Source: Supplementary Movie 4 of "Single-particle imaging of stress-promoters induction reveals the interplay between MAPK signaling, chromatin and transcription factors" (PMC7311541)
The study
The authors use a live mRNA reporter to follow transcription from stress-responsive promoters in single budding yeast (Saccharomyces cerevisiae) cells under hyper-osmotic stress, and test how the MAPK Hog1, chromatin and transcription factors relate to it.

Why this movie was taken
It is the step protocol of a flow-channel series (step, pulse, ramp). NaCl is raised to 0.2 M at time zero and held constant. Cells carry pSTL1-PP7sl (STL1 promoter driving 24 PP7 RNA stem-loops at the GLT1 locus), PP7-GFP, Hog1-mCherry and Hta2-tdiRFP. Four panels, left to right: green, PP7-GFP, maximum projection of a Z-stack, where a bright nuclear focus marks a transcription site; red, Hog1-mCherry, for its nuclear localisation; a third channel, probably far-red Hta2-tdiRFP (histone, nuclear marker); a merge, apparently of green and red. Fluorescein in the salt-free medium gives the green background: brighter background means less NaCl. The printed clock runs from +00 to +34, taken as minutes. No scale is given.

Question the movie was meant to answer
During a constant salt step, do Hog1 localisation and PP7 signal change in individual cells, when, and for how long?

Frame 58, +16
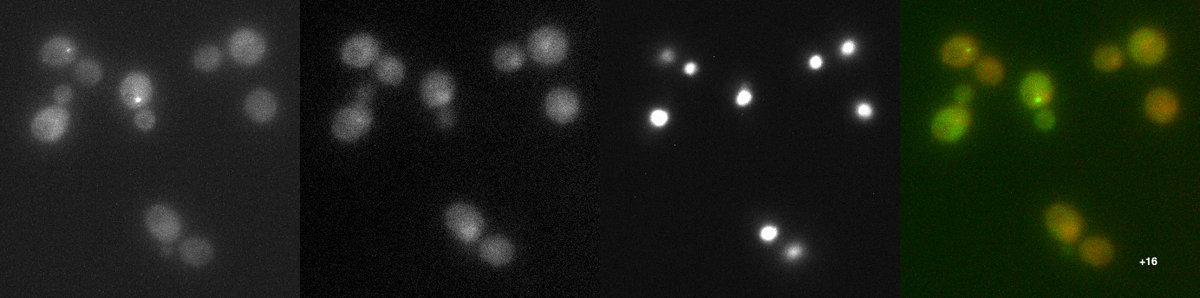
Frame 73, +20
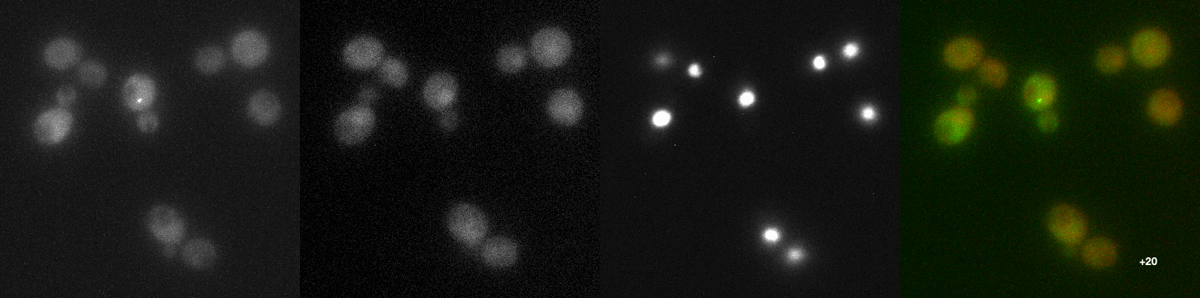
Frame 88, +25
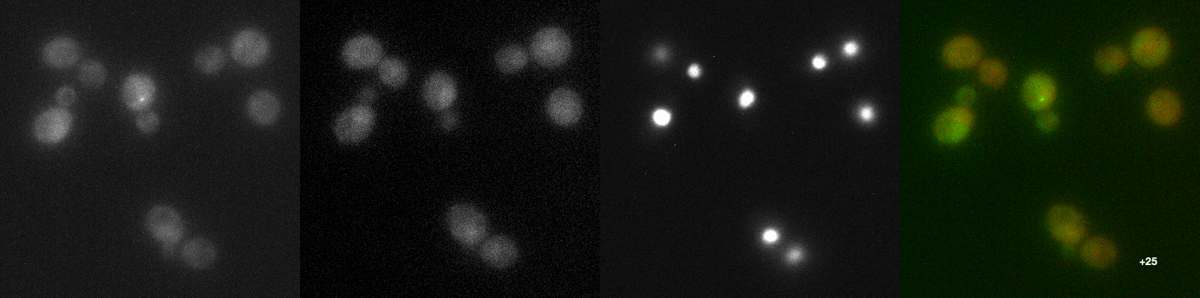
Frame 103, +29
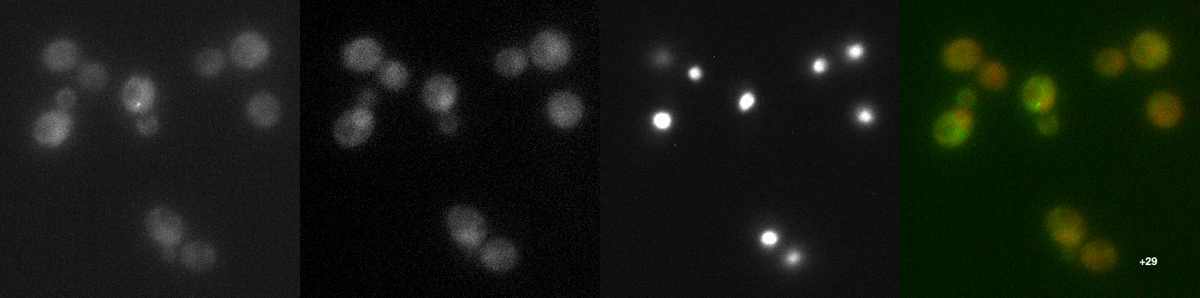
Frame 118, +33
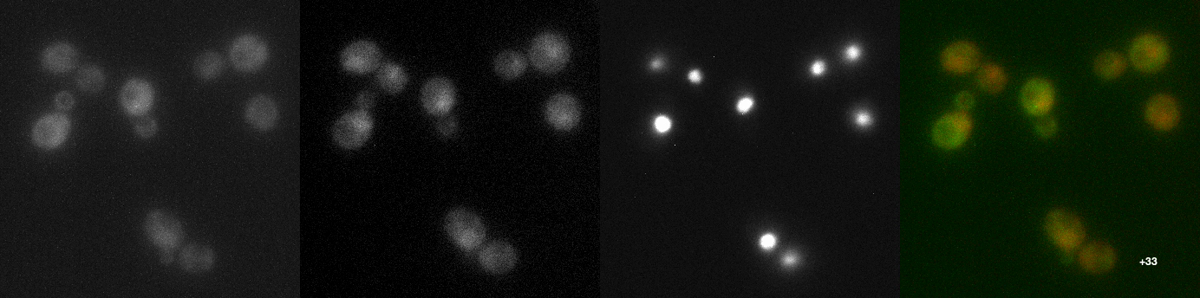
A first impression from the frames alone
One STL1 site keeps firing for about 25 minutes, well past visible Hog1 nuclear enrichment. Seen: the PP7-GFP focus starts at about +06 and stays bright to about +24. It then declines slowly and drops in and out at +32 to +33. Hog1-mCherry is nearly even from about +16, and the other clear sites are gone by about +19. Established: a polymerase should cross a gene of GLT1's length in minutes, so run-off alone does not cover this tail. Inference: the promoter may hold an open state that no longer needs much nuclear Hog1. A trace of active Hog1 bound at the locus, or slow release of finished RNA, would look the same. Her Hog1 patch also lingered longest, which leaves residual kinase possible. The slow dimming suggests gradually rarer initiation rather than abrupt closure.

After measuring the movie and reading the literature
One yeast cell's gene stays on unusually long
In one of nine salt-stressed yeast cells, a gene that normally switches off as the stress kinase leaves the nucleus stayed visibly active about 14 minutes longer, a rare outlier that the original paper very probably already plots as a single unremarked point.

When yeast meet a salt step, the kinase Hog1 enters the nucleus, switches on genes such as STL1, and leaves as the cell adapts. Here the STL1 promoter drives an RNA that lights up as a spot while it is being made. Does one spot really outlast Hog1, and what would that mean?

The tests that would give the cause, inhibiting Hog1 after export or marking both ends of the gene, cannot be done on a movie. What follows is persistence seen in one cell of nine.

It is real. In the central budded cell the spot appears at about +6, stays bright to about +24.5, falls to roughly half, and is lost around +30 to +32. A control search elsewhere in the same cell finds nothing comparable. The five other sustained sites end between +12 and +18. Hog1 in this cell was 80% back from its peak by +16.7, and three other cells reached half-decay later, so it did not linger longest here.

Several measurements limit the reading. The brightest pixels are clipped until about frame 78, so plateau flatness is unreliable. From +6 to +16 the spot sits at or just outside the nuclear outline, unlike four other sites; later it lies mostly inside. The raw fade is slower than a single 6.6-minute passage over the gene, though noise makes this weak. Four other sites cleared in 1.4 to 3.2 minutes.

The likeliest reading is that initiation continued to about +24, some seven minutes after most Hog1 had left. This is inferred from the paper's elongation time. Slow release of RNA, a granule, two replicated copies and traces of bound Hog1 all remain possible. The slight late rise of nuclear Hog1 is no help: cells without a late spot show it, and so do unstressed cells in Supplementary Fig. 5b.

It is rare. None of 38 traces in two other step movies passed about +18; all six pulse sites were gone by +10; two of four ramp sites lasted past +25, but there salt and Hog1 are held up.

The paper very probably contains it. Figure 6f has one step cell with adaptation near 17 minutes and spot end near 29, matching this cell, and Figure 6a shows three more above 20 minutes at 0.2 M. The text attributes the scatter to single-cell variability and does not discuss the outlier. The observation stands; the open-promoter interpretation is untested and the finding adds little.

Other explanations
1. Residual or resumed Hog1 activity (a cause within the main explanation; about 25%). For: late ratio 1.6-1.9 against 1.4 before; pulse sites vanish within minutes of Hog1 exit (text; 6 of 6 gone by +10). Against: non-firing B and G show the same late rise, and in Supplementary Fig. 5b even unstressed cells drift up by 30 min, so the late rise is no evidence of activity. Trace locus-bound Hog1 would be invisible. 
2. Slow polymerases or finished RNA held at the site, with no late initiation. About 20%. For: raw fade is slower than one run-off; a single loop array cannot separate these. Against: most of the signal is held about 8 min past adaptation while other sites clear in 1.4-3.2 min. 
3. PP7-GFP/RNA granule off the gene. About 12%. For: at +6-16 histone at the focus is 0.44 of peak, lower than in 4 of 4 other cells (0.75-1.00), and above half in only 0.33-0.55 of frames. Against: inside the nuclear outline at +16-24.5 (0.84-0.90) and mostly at +24.5-30.5 (0.67-0.71 of frames), and it appears with the other sites. A gene at the nuclear edge looks the same; the authors widen the nucleus by 5 pixels for this reason. 
4. Two replicated sister copies shutting off separately. Possible contributor. For: budded cell, single nucleus; late focus slightly elongated (1.22 against 1.12). Against: another cell's site is more elongated (1.47), and motion between Z-slices gives the same shape. Not tested. 
5. Imaging artefact. About 3% for persistence (same-cell control); clipping does affect plateau shape.

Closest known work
Nearest: PMC7311541 (source, opened): same promoter, strain, protocol and quantity (Fig. 6f). Left as new: only the trace shape of one outlier, and that it is not explained by later Hog1 exit. 
PMC6572782 (opened, passages only): smFISH of STL1 and CTT1 in single cells after 0.2 and 0.4 M NaCl, 0-55 min; fixed cells, so no site followed over time and no Hog1 in the passages read. 
PMC5720810 (opened, passages only): Hog1 phosphorylates Spt4 to support elongation at STL1 and CTT1; bears on slow elongation; the passages read are population assays. 
PMC3580498 (not opened, search listing): Hog1 and Pol II at stress loci by genome-wide localisation; bears on locus-bound Hog1. 
Six searches listed no paper on a single STL1 site outlasting Hog1 export.

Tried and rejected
Bleaching: dividing by cell GFP kept the plateau and the drop after +24.5. Noise peak: same-cell control 12-17. Hog1 exiting latest in this cell: rejected. Late Hog1 rise as evidence of activity: rejected, also in non-firing cells and in unstressed cells in the paper. Mitotic nucleus: stays single, axis ratio 1.12-1.36. 
Withdrawn from my first version: that the fade equals one run-off after an abrupt stop. A free fit over the clipped trace starts at +20.7 and lasts 14 min, and on unclipped frames 10 min fits better than 6.6. Also withdrawn: that the focus stays within the nuclear outline throughout; early on it is at or outside it. 
Limits: Movie 6 traces in two cells flicker, probably tracker loss, so only end times were used. Movie 1 and 2 times count from frame 1, about 1 min before their salt addition.

